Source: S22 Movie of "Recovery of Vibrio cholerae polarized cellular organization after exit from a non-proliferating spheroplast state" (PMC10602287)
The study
V. cholerae, normally a curved rod with two circular chromosomes (Chr1 and Chr2), turns into non-proliferating, wall-deficient spheres (spheroplasts) in L-arabinose. The authors remove the L-arabinose and follow single cells by live microscopy, looking at cell shape, cell-wall and division proteins, and chromosomes.

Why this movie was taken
It is part of the work on DNA replication after L-arabinose removal. The cells (N16961 derivative, strain AHV42) make SeqA-YGFP from the native seqA locus and promoter. SeqA binds newly made, hemimethylated DNA behind replication forks and leaves once it is fully methylated, so it reports on replication. Left: bright field, reconstructed from a focus stack. Right: SeqA-YGFP (green), one focal plane. Cells are on an M9 minimal medium agarose pad at 30°C without L-arabinose. One frame every 5 min, 80 frames; no clock or scale bar is printed.

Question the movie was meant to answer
Is there DNA replication in these cells after L-arabinose removal, and if so when, and how does the SeqA signal change over time relative to cell shape?

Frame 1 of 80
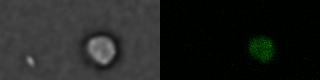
This Vibrio cholerae cell is a spheroplast: without a working peptidoglycan wall to hold the curved-rod shape, it has rounded up into one near-spherical body with a slightly angular outline. In V. cholerae spheres made with wall-targeting antibiotics, the periplasm condenses into a single compartment that pushes the cytoplasm aside under a mostly circular outer membrane (PMC4401780). The dark rim is broader and fainter beside this cell's tapered side than opposite, so a pocket may already lie there. Inside should be Chr1 and Chr2, perhaps in several copies: a sister spheroplast with labelled origins starts with at least two Chr2 origin foci.

The experiment asks whether replication runs once L-arabinose is gone, and whether it comes before, with or after any change in shape. SeqA binds the hemimethylated DNA trailing active forks and gathers into foci, which disperse once Dam methylase catches up.

At this point the cell looks replication-quiet. SeqA-YGFP fills the cell body with a weak, grainy signal and no distinct focus, as expected if most SeqA is free or loosely bound across fully methylated DNA. The cell does contain SeqA, so the lack of foci is not simply a lack of reporter, but a single focal plane could miss a focus lying above or below.

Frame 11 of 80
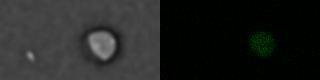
In the first 50 min without L-arabinose the cell stays a non-growing spheroplast and shows no sign of replication. SeqA-YGFP remains spread through the cell body with no focus that persists from one time point to the next, so no large hemimethylated tract is building up behind forks in this plane.

The diffuse SeqA signal is level to 35 min, then falls by over a third by 50 min. The cell has not enlarged, so growth has not diluted it. Bleaching alone fits poorly, because it should have begun with the first exposures. A change of focal plane or illumination is possible, as is real SeqA loss, and the movie cannot choose between them.

The cell body keeps a blunt, tapered side, and its corners look slightly sharper by the end. A purely fluid membrane under turgor would round up, so something shapes this outline, perhaps residual peptidoglycan or a condensed periplasm pressing on the cytoplasm. The change is too small to call a return toward rod shape. Recovery, if it comes, has a lag, probably while the cell clears L-arabinose or its products and restores metabolism.

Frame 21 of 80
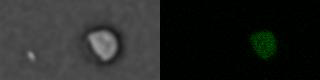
Between 50 and 100 min without L-arabinose, the cell begins to reorganise its envelope while replication still appears off. One corner of the cytoplasm sharpens steadily into a point, and the side joining it to the opposite tip flattens, turning the rounded body into a D shape. The outer boundary does not flatten with it: from about 60 min a faint lens lies beside the flat side, enclosed by a rounded outer line. The inner membrane is therefore probably flattening against a pocket of periplasm held under the outer membrane. Sister cells with labelled compartments show just this, with periplasmic mCherry filling the space on the side where the cytoplasm flattens. Local peptidoglycan insertion may set the corners, but nothing here reports it.

SeqA-YGFP dips again at 55 min, then returns to its starting level by about 80 min and stays spread through the cell, with no lasting focus. Full recovery rules out bleaching as the main cause of the dip; a change of plane or illumination, or renewed SeqA synthesis, would fit. More SeqA without clustering is not evidence of forks, so shape change seems to precede any detectable replication so far.

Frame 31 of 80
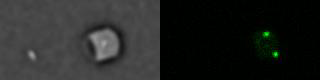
Between 140 and 150 min without L-arabinose, SeqA-YGFP gathers from a diffuse pool into one focus at 145 min and two bright foci near opposite edges by 150 min, the first good evidence of active replication. Forks have probably started and are leaving hemimethylated DNA faster than Dam methylates it. The rest of the cell dims as the foci appear while the total in-plane signal barely changes, so SeqA is being recruited from the existing pool rather than newly made. A gradual dimming of the diffuse pool around 125-135 min came before this and is separate.

The foci cannot be assigned. They could be separated forks of one chromosome, two chromosome copies, or Chr1 and Chr2. In growing V. cholerae, Chr2 starts only after Chr1 forks pass crtS (PMC5991422), so Chr1 and Chr2 firing together would be less expected.

The cell was reshaping well before this. The flat side has become concave around a darkening pocket still bounded by the rounded outer line, and its far end has squared into a second corner. The cytoplasm is probably starting to wrap around swollen periplasm. Replication thus becomes detectable while the cytoplasm is far from a rod and its visible area is only about a tenth larger than at the start.

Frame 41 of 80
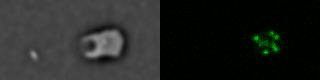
Replication is now well under way: by 155 min the two SeqA-YGFP foci have given way to four, and by 200 min about six clusters occupy the cell body. SeqA is therefore following several hemimethylated tracts at once. Sister forks may be separating, both chromosomes may be copying, or several genome copies may be firing; one focal plane cannot tell these apart or count forks. The clusters smear, pair and re-form between time points, as expected if tracts move and methylation clears older ones. From 160 to 185 min they ring a dim centre, suggesting that the replicating DNA lies near the envelope, but later some signal also appears inside.

Meanwhile the cytoplasm engulfs its periplasmic pocket. The two corners extend into prongs around the dark space and the cell lengthens along that axis, much as in sister cells where the space between such prongs is filled with periplasmic mCherry. The prongs are therefore cytoplasm closing on periplasm, not arms reaching into open medium. New wall probably supports their growth. SeqA foci stay in the body and reach only the prong bases, so the tips seem to lack replicating DNA. Replication and reshaping now proceed together, without a rod yet.

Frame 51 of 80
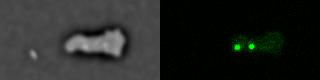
The cell appears to finish one bout of replication and start another while completing the engulfment and narrowing into a rod-like extension. SeqA-YGFP clusters peak at about eight at 205 min, drop to four by 215 min and then blur, and by 240 min the protein fills the cell without foci, as expected once forks finish and Dam catches up. The total SeqA signal rises as the foci vanish, so this is dispersal rather than loss from the focal plane. The even pool lasts only to 245 min: at 250 min two bright foci appear, both in the narrow extension, while the wide body keeps only diffuse signal. New initiation there is likely, so this part holds DNA.

Cytoplasm closes around the periplasmic pocket by about 210-215 min, and the dark space shrinks and is gone by about 235 min as that end lengthens and then bends. The trapped periplasm has probably been squeezed out or redistributed around the cell; in a sister cell, mCherry spreads from such a pocket into a thin layer under the envelope. Wall synthesis probably narrows and extends this end, while the opposite end stays broad and angular: recovery is uneven, and no division is visible.

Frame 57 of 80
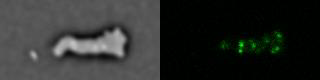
A second replication round spreads through the whole cell. The two SeqA-YGFP foci in the narrow extension become about five by 255 min, several of them in the wide body, whose diffuse pool dims as SeqA is recruited. DNA in the wide end thus joins within one time point, probably as several chromosome copies start almost together in one shared cytoplasm. In other bacteria SeqA itself helps this synchrony by holding newly fired origins inactive (PMC2865523). The first round also began as one or two foci and multiplied, about 105 min earlier, which suggests a returning replication cycle.

From 260 to 275 min the foci blur into dimmer, elongated clusters, then partly sharpen by 280 min. SeqA is probably spread over more, moving tracts as Dam clears older ones. The whole signal also sinks at 270 min and recovers within 5-10 min, too fast and too reversible for bleaching, so part of the dimming is probably a change of focal plane. SeqA does not return to an even pool, so replication probably continues.

The narrow end lengthens steadily at near-constant width and hooks, probably through rod-type wall synthesis, while the broad end stays angular and knobbed. No division is visible.

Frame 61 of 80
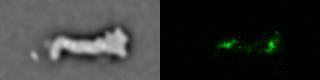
Replication continues, but its sites are being reorganised: SeqA-YGFP goes from many separate foci along the cell at 280 min to two dominant masses by 300 min, one near the elbow of the narrow extension and one in the wide body. The change passes through an intermediate stage. Paired foci behind the elbow smear into a cloud and merge with the focus beside it, the wide-body foci blur and regather, and the focus between them persists to 295 min, then fades.

Chromosome copies are probably being pulled into two groups, with replication in the middle finished or its DNA moved away. SeqA marks only hemimethylated DNA, so the faint middle need not be DNA-free, and the final separation rests on one time point in one plane.

The hook bends more sharply and lengthens slightly, its tip lacking SeqA foci, while the wide end hardly changes. Faint blebs appear and persist beside the hook from 285 min and below the wide body from 290 min. They carry no SeqA signal and are probably vesicles of outer membrane and surplus periplasm: in a sister cell a similar faint vesicle is full of periplasmic mCherry and empty of cytoplasmic marker. No constriction marks a division site.

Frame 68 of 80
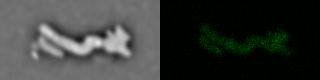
The cell finishes its second bout of replication and then divides, releasing a rod-like daughter. SeqA-YGFP loses its mass near the elbow first, keeps one focus at the base of the wide body at 310 min, and is even throughout by 320 min. Forks have probably finished and Dam has caught up. The even pool lasts to 335 min, so focal drift alone is an unlikely cause.

Meanwhile the hook folds into a hairpin, still continuous at 320 min. By 325 min it has parted at the bend, and the rod's new pole then slides past the daughter until the two lie side by side. The elbow I had read as a mere bend was therefore probably the division site, with an FtsZ-driven septum hidden in it. The daughter carries diffuse SeqA, but its DNA content is unproven.

The rod keeps elongating and kinks beside the wide body, where a narrow waist forms. This could be a second septum or simply buckling; the wide end stays knobbed and attached.

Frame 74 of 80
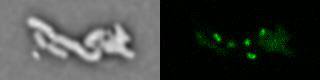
The rod-like progeny begin a third replication bout while divisions continue. SeqA-YGFP stays diffuse to 350 min, gathers into two foci in the long rod by 355 min and five along it and its arched arm by 360 min, then some foci elongate or double, as if tracts are separating. Onsets near 145, 250 and 355 min suggest a replication cycle of about 105 min.

The rod's pool is drained as SeqA is recruited, falling by about two thirds in 10-15 min, while the wide body and the outer part of the earlier daughter keep their diffuse signal without foci. Unlike the second bout, the wide body has not joined by 365 min, so its cytoplasm is probably now sealed off; the narrow waist seen earlier was more likely a septum than mere buckling.

The rod also kinks near its far end, but the segment beyond the kink holds SeqA at 350 min and empties together with the rest of the rod. Its cytoplasm was therefore probably still continuous with the replicating part at 355 min, so the kink is not yet a finished septum.

Meanwhile the rod folds as it lengthens and parts at its elbow by 365 min, leaving the arm beside the wide body. The daughter notches from about 355 min into two segments. Wide-body shape barely changes in this interval.

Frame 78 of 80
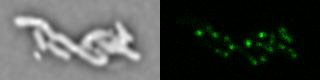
The third replication bout spreads compartment by compartment, each switching on at its own time. By 370 min the wide body's diffuse SeqA-YGFP has drained into several foci, reaching its spike and lower arm, 10-15 min after the rods. That delay fits a sealed-off cytoplasm, and the near-simultaneous foci suggest several chromosome copies initiating together. The wide body, though misshapen, is thus still replicating, and its lower arm lengthens slightly.

The earlier daughter now shows replicating DNA. A focus appears in its inner segment at 370 min and becomes two by 385 min, while the outer segment stays diffuse until a bright focus forms there at 385 min. The two halves have probably separated, each inheriting DNA.

In the rods the foci multiply and dim individually, as expected if replicating tracts separate and share the SeqA pool. The long rod keeps extending and its kink sharpens. The segment beyond the kink has no foci and almost no SeqA, having emptied along with the rest of the rod, which suggests that its SeqA was drawn onto replicating DNA elsewhere and that it holds little or no replicating DNA itself.

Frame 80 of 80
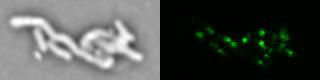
The third replication bout is still under way when the movie ends at 395 min. SeqA-YGFP stays clustered in the rods, the arched arm, the wide body and the outer daughter segment, whose focus persists and elongates; this strengthens the case that it carries its own DNA. One focus in the wide body's inward-pointing part brightens steadily, while the inner daughter's pair separates, then dims. Much of the other flicker could be tracts crossing the focal plane.

The long rod extends at both ends and its hooked pole straightens, probably through continued wall synthesis along its sides. The foci near that pole travel outward with it, whereas the segment past the kink remains without foci. The wide body stays misshapen, though its lower arm lengthens slightly.

Overall, envelope remodelling begins before detectable replication near 150 min. Bouts then recur about every 100 min, while rod-like progeny emerge by uneven growth and division rather than the whole sphere reshaping into one rod.

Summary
The spheroplast recovers by reorganising its envelope and then restarting its replication cycle. SeqA-YGFP gathers on hemimethylated DNA behind forks and disperses once Dam methylates it. Until 140 min SeqA stays diffuse, although from 50-100 min the cytoplasm flattens and sharpens along one side, beside a pocket that is very probably condensed periplasm. The first focus appears at 145 min, two by 150 min and about eight by 205 min, while cytoplasm grows around the pocket, encloses it by 210-215 min and the dark space is gone by 235 min. SeqA is diffuse again at 240-245 min, when one end has become a narrow extension.

A second bout starts at 250 min, spreads through the cell within 5 min and ends by about 320 min, so it lasts roughly 65-70 min against about 90 min for the first. A rod-like daughter separates by 325 min and SeqA stays even to 350 min. A third bout begins at 355 min in the rods, reaches the wide body 10-15 min later and is still running at 395 min. Rods emerge by uneven outgrowth and division, while the wide body stays misshapen but keeps replicating.

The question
Yes, this cell very probably replicates its DNA after L-arabinose removal, but only after a lag. SeqA is diffuse in frame 1 and through the first 140 min, then forms two foci by frame 31 (150 min), when the cell is already angular but far from a rod. As they form, the diffuse pool drains while the total signal barely changes, so this is recruitment. Foci multiply as the cell elongates (frame 57, 280 min), disperse around division (frame 68, 335 min) and return in the progeny (frame 80, 395 min). Shape change thus begins before detectable replication, then both proceed together.

The movie answers timing clearly for this cell, but the question only partly overall: SeqA is indirect, one plane can miss foci, the signal dips reversibly for reasons not fixed here, Chr1 and Chr2 are indistinguishable, and there is one cell and no L-arabinose control.

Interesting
1. Replication comes in bouts whose first foci are about 105 min apart, with many foci appearing almost together and diffuse SeqA between. Several chromosome copies may share one initiation clock until division seals compartments, after which the wide body lags the rods. A sister spheroplast already holds at least two Chr2 origin foci at the start, so extra copies may predate recovery. I am fairly confident of the bouts, less so of copy number. Test: label both origins and DnaN, image in three dimensions, and measure DNA content.

2. The cytoplasm engulfs the periplasm. The pocket lies beside the flattening side, is wrapped by two prongs and fades; sister movies show periplasmic mCherry in the same place, and V. cholerae spheres made with antibiotics also condense their periplasm on one side (PMC4401780). High confidence in its identity, low in what drives closure. Test: image periplasmic and membrane markers with a fluorescent D-amino acid, with and without MreB inhibition.

3. The long rod's segment beyond the kink loses its diffuse SeqA together with the replicating rod and never forms foci. It probably shares that cytoplasm at first but has little replicating DNA, unlike the wide body, which keeps its pool. Moderate to low confidence, because it could have left the focal plane. Test: add a DNA stain and a membrane dye, take focus stacks, and follow whether it later grows or divides.

